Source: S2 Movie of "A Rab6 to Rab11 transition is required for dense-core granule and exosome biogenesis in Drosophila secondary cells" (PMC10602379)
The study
The authors use secondary cells of the Drosophila male accessory gland, which have unusually large secretory compartments (about 5 µm across), to study how dense-core granules (condensed stores of secreted protein) and exosomes are made. They follow Rab GTPases, membrane proteins that mark compartment identity, in living cells, and separately knock down trafficking genes.

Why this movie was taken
It is part of the description of unperturbed secretory compartments, with no knockdown. A living secondary cell in a dissected adult gland, mounted in PBS between coverslips, is filmed by wide-field microscopy. Main cells surround secondary cells in the gland. Single merged panel: DIC in grey, YFP-Rab1 (Golgi-associated Rab) in yellow, CFP-Rab6 (associated with the trans-Golgi) in cyan, both tagged at their own gene loci. The printed clock runs from 0 to 120 min over 31 frames, so about 4 min per frame. The scale bar is probably 10 µm, as in the related figure.

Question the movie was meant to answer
How do compartments carrying Rab1, Rab6 or both behave over time, in labelling, size, shape and relation to each other?

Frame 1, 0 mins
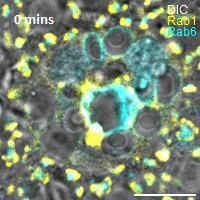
This secondary cell packages secreted proteins into compartments large enough to resolve individually, several holding a condensed dense core that DIC shows as a rounded body inside a paler lumen. From other work, Rab1 acts in ER-to-Golgi and early Golgi traffic and Rab6 at the trans-Golgi, so a compartment's Rab coat hints at its place in the pathway. The movie asks whether that identity is fixed or changes as a compartment matures.

The cell now holds compartments in several states at once. A large, angular central compartment carries the strongest Rab6, with Rab1 overlapping along parts of its edge and a dense Rab1-rich mass abutting one corner; its interior shows no clearly outlined core, so it may be a precursor that has not yet condensed its cargo. Two neighbours have thinner Rab6 rims, and one of these already contains a core. Other cored compartments have little of either Rab, consistent with later stages, though one frame cannot establish the order. Two grainy, Rab6-hazy areas are probably the paired nuclei or the cytoplasm over them, since these gland cells are binucleate.

In the surrounding main cells, small paired Rab1 and Rab6 spots fit the scattered Golgi stacks typical of flies, with early and late faces side by side.

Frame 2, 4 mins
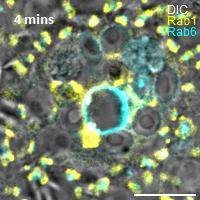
The large Rab6 compartment begins to round up within 4 minutes, while its coat stays mixed. Its angular outline gives way to a smooth, nearly circular rim, yet Rab1 still overlaps Rab6 along roughly 40% of that rim, about as much as before, with two bright shared patches where Rab1 membrane abuts it. Shape therefore changes before Rab identity does. The corner that reached toward neighbouring compartments has gone, leaving a looser Rab1-rich strand with some Rab6 in the gap. The membrane has probably relaxed after being pulled or squeezed, or has just completed a fusion. Part of the thick Rab6 wedge on one side may come from a second Rab6 compartment at another depth, because a companion movie (S1) of what appears to be the same cell shows one lying there. The lumen still shows no core.

Rab1 now also brightens around a small neighbouring compartment, perhaps through recruitment or Golgi membrane moving alongside. The paired cored compartments between the two grainy areas have dimmer Rab6 rims, but in the companion plane both keep a thin rim, so focus explains this better than Rab6 loss. The grainy areas are most likely the two nuclei of this binucleate cell [PMC6492190]; the rounded Rab6-edged profiles sit at the edge of one of them.

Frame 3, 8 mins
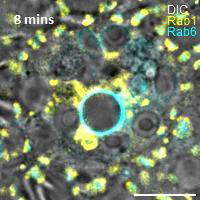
The central compartment finishes rounding and starts to lose Rab1 from its coat. Its Rab6, thicker on one side at 4 minutes, now forms a nearly even rim around a circular outline about 6.7 µm across, if the bar is 10 µm. Its width has barely changed, so it probably redistributed membrane and Rab6 rather than gaining volume. The two bright patches where Rab1 and Rab6 coincided have gone, and the area of strong overlap falls by nearly a third, while Rab1 on main-cell Golgi dims by only about a tenth since the start. Bleaching alone therefore does not explain it; Rab1 is probably leaving the rim, or Rab1 membrane is separating from it. The lumen is smooth, still with no core, which supports an uncondensed precursor.

The remaining Rab1 sits mostly outside the rim, in masses pressed against it on several sides, with paler overlap on the sides facing them. These look like docked Golgi membrane and could be a route for cargo or membrane delivery, though no transfer is visible. The corner mass now shows a paler centre, suggesting a curved or ring-like membrane. Nearby cored compartments persist with little Rab.

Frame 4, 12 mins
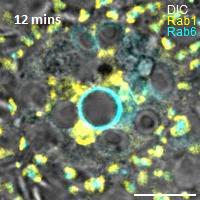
The central compartment changes from a partly mixed coat to an almost purely Rab6 one. Rab1 overlapped Rab6 on about 40% of its rim at 0 to 4 minutes and on a third at 8, but now does so on only about a tenth, mainly beside docked Rab1 membrane. Main-cell Golgi keeps its Rab1 over the same 4 minutes, so this is not general bleaching. The simplest reading is a move from mixed Rab1/Rab6 to Rab6 identity as the compartment rounds, although docked Golgi membrane peeling away from a compartment that already carried Rab6 could look similar.

It also begins to contract, from about 6.7 to 6.2 µm across, while staying spherical with a smooth lumen and no core. A focus shift could contribute, so one step does not yet make a trend.

The Golgi-like membrane around it is still moving. The ring-like Rab1 mass remains docked, and on the opposite side the Rab1 strand has drawn into a patch mixed with Rab6. The diffuse Rab6 between this compartment and the cored one beside it is probably out-of-focus light from a second, elongated Rab6 compartment, which the companion movie (S1) shows at another depth in what appears to be this cell. Two touching neighbours look wider and one core less clear, probably through a small focus change.

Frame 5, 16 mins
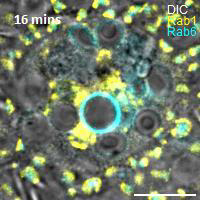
The central compartment keeps contracting with its new, mostly Rab6 coat. It narrows from about 6.2 to 5.8 µm, a second step of similar size after the one at 12 minutes, so focus alone is becoming a weaker explanation. Rab1 overlap on the rim stays at about a tenth, and the rim keeps a nearly even Rab6 coat. The lumen is smooth with no core, so acquiring a Rab6 coat does not by itself trigger rapid condensation.

The Golgi-like membrane pressed against it is more dynamic. The ring-like Rab1 mass opens into a broad part still touching the compartment and a separate curved strip beyond a narrow gap, as if a cisterna or bent sheet were turning or splitting. On the far side, the mixed patch leaves small Rab1 and Rab6 pieces, so any link there was probably transient or has left the focal plane.

The core of the compartment just below is sharp again and Rab6 on the paired cored compartments has brightened, supporting focus rather than core or Rab6 loss. The clearer Rab6 rim of a small neighbour probably belongs to another Rab6 compartment centred at a different depth.

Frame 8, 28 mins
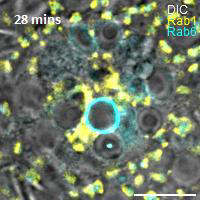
The central compartment is still contracting while its coat becomes almost purely Rab6. Its width falls from about 5.8 to 5.0 µm over these 12 minutes, continuing the decline of the two previous steps, and Rab1 overlap on the rim is nearly gone. If it is still near-spherical, it has lost roughly a quarter of its surface and a third of its volume since 16 minutes, so both membrane and fluid must leave. The rim stays crisp, but drift off the equator could contribute. No core is evident, so any concentration of cargo has not yet produced visible condensation.

The Rab6 haze beside it has spread, and a short Rab6-positive spike points into it. Both lie where the companion movie (S1) shows an elongated Rab6 compartment at another depth, so the haze is probably its out-of-focus coat and the spike may be the edge of its membrane rather than a tubule. No detachment is visible.

The docked Rab1 membrane breaks into smaller clumps, and the mixed patch on the far side resolves into mostly Rab1 spots.

The cored compartment below gains a bright Rab6-channel spot in its interior, possibly internalised Rab6 membrane, but a single frame cannot exclude a vesicle lying above it.

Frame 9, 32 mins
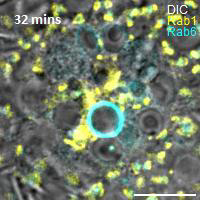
The central compartment pauses in its contraction. Its width stays at about 5.1 µm and its lumen is nearly unchanged, after a steady fall over the previous 20 minutes. The pause could mean that membrane and fluid loss has slowed, or a small focus change could mask a continuing decline. The coat is now Rab6 with essentially no Rab1 overlap, and the lumen still shows no core.

The Rab6 spike is gone and the haze beside it is weaker. Because another Rab6 compartment lies there at a different depth in the companion movie (S1), a shift of that neighbour or of focus explains this better than a tubule retracting or detaching, and no carrier is seen leaving.

In the cored compartment below, the Rab6-channel spot persists, dimmer and shifted relative to the core. A mobile vesicle inside the lumen is now more plausible, though one lying above it remains possible.

Rab1 membrane stays docked in two large masses, while a faint Rab1 halo partly borders a small dark compartment nearby. The small Rab6 compartment beyond looks filled rather than rimmed, probably because its cap is in view.

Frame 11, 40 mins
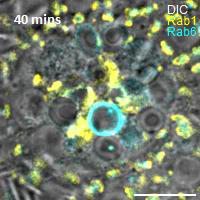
The central compartment now contracts only slowly and shows a small Rab6 spot over its lumen, just inside the rim. Its width falls from about 5.1 to 4.9 µm in 8 minutes, so the shrinkage has slowed rather than stopped, and its coat stays strongly Rab6 with no core inside. The spot may be an inward bud or an intraluminal vesicle, the exosome precursor; in these cells some such vesicles carry Rab6 [PMC12361456]. However, the companion movie (S1) places the margin of another Rab6 compartment over this part of the lumen, so membrane above or below is an equally good reading. In the cored compartment below, the Rab6-channel spot has stayed at the core's edge throughout, favouring a vesicle held inside.

Golgi-like membrane beside the central compartment reorganises. One Rab1 mass lengthens into a curved band, and thin mixed Rab1 and Rab6 arcs partly outline a small round profile at its base and an angular dark one on the other side. These could be young compartments receiving both Rabs, or existing ones wrapped by Golgi membrane.

The neighbour touching the central compartment on its Rab1-rich side, which has little of either Rab, now shows a core. Its gradual sharpening as others blur suggests a focal shift revealing an existing core rather than condensation.

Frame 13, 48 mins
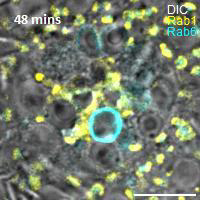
The Golgi-like membrane beside the central compartment draws together around a young-looking neighbour. The thin Rab1 and Rab6 arcs that partly outlined the angular dark profile nearly enclose it at 44 minutes and still cover its top and one side at 48. A rim that follows the same body as its shape changes suggests a compartment carrying both Rabs, perhaps an early Golgi-derived precursor, although tightly wrapped cisternae remain possible. The long Rab1 band meanwhile shortens into a compact mass with more overlapping Rab6, and Rab1 strands stretch along the central compartment's flank.

The central compartment shifts about 1 µm and stays near 4.8 µm across. It keeps its strong, almost exclusively Rab6 coat and lacks an obvious core, so its identity is stable beside this moving membrane.

The Rab6 spots over its lumen and in the cored compartment below have both faded from view. A mobile vesicle inside the cored compartment could simply have moved out of the focal plane, while the other spot may have belonged to membrane at another depth.

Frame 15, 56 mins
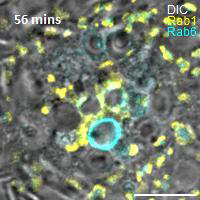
The Golgi-like membrane now borders two young-looking compartments beside the central one. The small round profile gains a clear outline by 52 minutes and is almost enclosed at 56, about 2.8 µm across, with Rab1 thicker on one side and Rab6 stronger on the other. Its angular neighbour goes from a wedge to a box to a rounder body, while its mixed Rab1 and Rab6 border thins and follows each shape. Both therefore look like real compartments carrying both Rabs, probably filling with cargo, although sharper focus could exaggerate any growth, and the uneven Rab1 may still be docked Golgi membrane.

The central compartment keeps its Rab6-only coat, so the cell holds mixed-Rab and Rab6 compartments side by side, but no conversion is seen. Its lumen gains a darker region at one edge, perhaps uneven content, not yet a defined core.

The left neighbour's core vanishes within 8 minutes, again probably a focal shift rather than core dissolution.

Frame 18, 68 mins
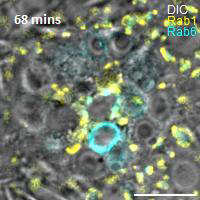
The two young compartments beside the central one appear to fuse. The Rab1-rich wall between them, continuous at 56 minutes, is gone by 60, leaving one elongated lumen about 5.7 µm long with mixed Rab1 and Rab6 around its edge. It then becomes shorter and broader by 64 minutes, as expected when joined membranes relax, but is angular again by 68. A dividing wall tilted out of focus remains possible, though the single lumen persists for three frames. This supports real compartments rather than wrapped cisternae, and suggests that precursors enlarge by merging with their own kind.

The merged compartment keeps both Rabs in patches, with Rab6 conspicuous at several points, so no clear conversion has occurred. Its neighbour, the central compartment, stays separate and Rab6-only; its shape flexes, but its dark region fades without forming a core.

Beside it, the Rab6 haze resolves into faintly edged profiles around darker interiors, so part of that haze probably belongs to compartments rather than tubules.

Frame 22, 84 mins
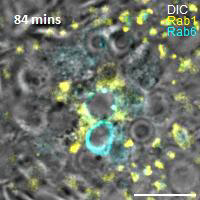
The merged compartment settles into a rounder body about 4.5 µm across and accumulates Rab6. Its angular outline softens by 76 minutes and no dividing wall returns through 84, which strengthens the case for fusion followed by membrane relaxation. Rab6 at its border rises steadily from just after the fusion, reaching about 1.7 times the 60-minute level by 80 to 84 minutes, even though Rab6 on main-cell Golgi dims. Rab6 is therefore being recruited or delivered, first as bright spots on the top and one side. Rab1 does not fall in exchange: relative to main-cell Golgi it stays roughly constant, and Rab1-rich membrane spreads along the opposite flank into the junction with the central compartment. The coat is still uneven, and no core is visible.

Above it, the Rab1 membrane arches over a dark profile and by 84 minutes forms a faint ring about 3 µm across with little Rab6. This may be an earlier, Rab1-only compartment, which would place Rab1, mixed and Rab6 states side by side, but a curved Golgi sheet remains possible.

The central compartment stays a small oval, about 3.9 by 4.5 µm, with strong Rab6 and no clear core. The companion movie (S1) shows a small Rab6-edged section there at another depth, so it may have moved or extended in depth, and its apparent shrinkage may be overstated.

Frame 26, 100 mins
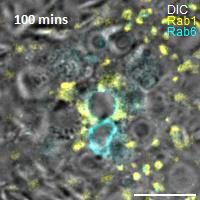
The merged compartment spreads its Rab6 into a thin, nearly continuous rim, a step toward trans-Golgi-type identity. The conspicuous Rab6 spots give way to this rim within 4 minutes, and by 100 minutes it surrounds most of a rounded body about 4.5 to 5 µm across. The amount of Rab6 at the border hardly changes, although main-cell Golgi keeps dimming, so this looks more like Rab6 redistributing over relaxed membrane, with some continued recruitment, than a sudden new coat; better focus could also even out the rim. Rab1 has not left: it persists on both lower flanks, partly overlapping Rab6, and has not fallen relative to main-cell Golgi, so this is Rab6 gain rather than exchange so far. The lumen is smooth and coreless, much as in the central compartment early on, which suggests that Rab6 arrives before visible condensation.

The central compartment stays Rab6-only but becomes angular, with one corner drawn out beside the merged compartment, probably by crowding or tension. Its lumen looks more uneven without a defined core.

The faint Rab1 ring opens into an arc and shrinks to a spot, so a curved Golgi sheet now seems likelier than the Rab1-only compartment I suggested.

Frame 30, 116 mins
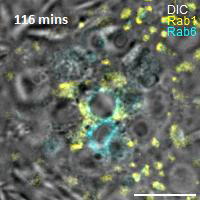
The merged compartment now holds its Rab6 coat rather than passing through it: the rim persists in every frame for 16 minutes around a rounded body still about 5 µm across, at a nearly constant level while Rab6 on main-cell Golgi is dim from bleaching. Rab1 at the contact on its top is weak but fluctuates from frame to frame, and large Rab1 masses still hug both lower flanks. There is no clear Rab1 retreat, so any conversion remains incomplete. Its lumen shows shifting DIC shading but no defined core.

The central compartment barely changes in size, about 3.5 by 4.4 µm. Its outline stays angular and its Rab6 rim becomes dimmer and patchier, with a thick patch at the lower edge. The rim dims by about as much as Rab6 on main-cell Golgi, so bleaching is enough to explain it without Rab6 leaving. The patch lies where the companion movie (S1) places an overlapping Rab6 compartment at another depth, which may add to it. The remaining lumen looks darker and uneven, though not a convincing core.

The cored compartments above are unchanged in this plane; in the companion plane both of the paired ones still carry thin Rab6 rims around their cores.

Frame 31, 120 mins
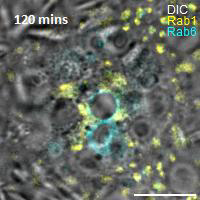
The cell is close to steady in these last 4 minutes. The central compartment keeps its Rab6 coat and its size, with a somewhat smoother outline, so its patchiness at 116 minutes was at least partly folding or focus. Its small lumen stays dark and uneven, without a defined core. The merged compartment stays about 5 µm across with a thin, nearly continuous Rab6 rim, while Rab1 still hugs both flanks and again borders the top.

Over two hours, this cell shows two compartments moving toward Rab6 identity at different times. The central one began angular with Rab1 and Rab6 sharing part of its rim, rounded up, lost nearly all of its Rab1 overlap within about 12 to 20 minutes and contracted. The other apparently enlarged by fusion of two mixed precursors and then gained Rab6, without a clear loss of Rab1. Neither formed a core.

Other work explains why cores may lag: in these cells precursors must acquire Rab11 before cores and intraluminal vesicles form, and about half of cored compartments still carry Rab6 [PMC12361456]. Rab11 is not labelled here, so that step could not be seen, and a cored compartment with faint Rab6 need not be losing it.

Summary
The secondary cell runs several large secretory compartments in parallel, with Golgi-like Rab1 membrane pressed against them. The central compartment began angular, with Rab1 and Rab6 overlapping along about 40% of its rim. It rounded up by 8 minutes, and the overlap fell to about a tenth by 12 minutes and almost nothing by 20, while main-cell Golgi kept most of its Rab1. It then contracted in this plane from about 6.7 µm across at 8 minutes to 5.0 at 28 and about 4 from 72 onward, keeping Rab6 and forming no clear core.

Beside it, two small profiles with mixed Rab1 and Rab6 borders emerged at 40–56 minutes. The wall between them disappeared by 60, and the merged body rounded up by 84. Rab6 at its border rose about 1.7-fold between 60 and 80–84 minutes, evened out into a thin rim by 88–100 and held to 120, with Rab1 still on its flanks.

The companion S1 movie apparently shows the same cell over the same two hours at another depth. It explains the Rab6 haze beside the central compartment as two further Rab6 compartments out of focus. It also shows thin Rab6 rims persisting on the paired cored compartments to 120 minutes, so their fading here does not establish Rab6 loss.

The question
Partly answered. The movie supports a move from mixed Rab1/Rab6 to Rab6 labelling. The central compartment does this at 0–20 minutes, together with rounding and followed by contraction. The merged compartment follows only part of the way: it gains Rab6 at 60–84 minutes and keeps it, but its Rab1 does not fall relative to main-cell Golgi, and some of that Rab1 may be docked Golgi membrane. No Rab1-only compartment was convincingly followed into the sequence. YFP-Rab1 and CFP-Rab6 both dim across the field, so late dimming of either is weak evidence. Compartments also round up, deform and apparently fuse, and strong Rab6 lasts at least 100 minutes after the central transition. Core formation and Rab6 loss were not caught. Other work links cores to Rab11 acquisition [PMC12361456], which is not labelled here.

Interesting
1. Two mixed-Rab compartments apparently fused before Rab6 accumulated (56–84 minutes). Fusion could build size, as homotypic fusion does for immature granules elsewhere [PMC5094852, PMC9813115], or even promote Rab6 recruitment. I am fairly confident of fusion, but not of a causal link. Fast 3D imaging with a membrane or lumen marker, and knockdown of candidate fusion SNAREs, would test this.

2. The central compartment contracted just as Rab1 left its rim. It may export membrane and fluid as it changes identity, before a core assembles. Confidence is moderate for 8–40 minutes and low later, because S1 shows a small Rab6-edged section of what is probably the same compartment at its own depth from 56 minutes, so movement in depth may exaggerate the shrinkage. Volume measurements from 3D stacks with both Rabs would separate these.

3. A Rab6-channel spot sat beside the core of one compartment at 28–40 minutes, left this plane, and a similar spot was visible in what is apparently the same compartment in S1 at 60–120 minutes. This favours a vesicle or vesicle cluster moving inside the lumen, in line with Rab6-marked intraluminal vesicles reported in these cells [PMC12361456]. A second spot appears beside the core of one of the paired compartments from 56 minutes. Confidence is moderate for the first and low for the spot over the central lumen at 40 minutes, where another Rab6 compartment overlaps. Confocal stacks with an exosome marker, or correlative electron microscopy, would settle this.

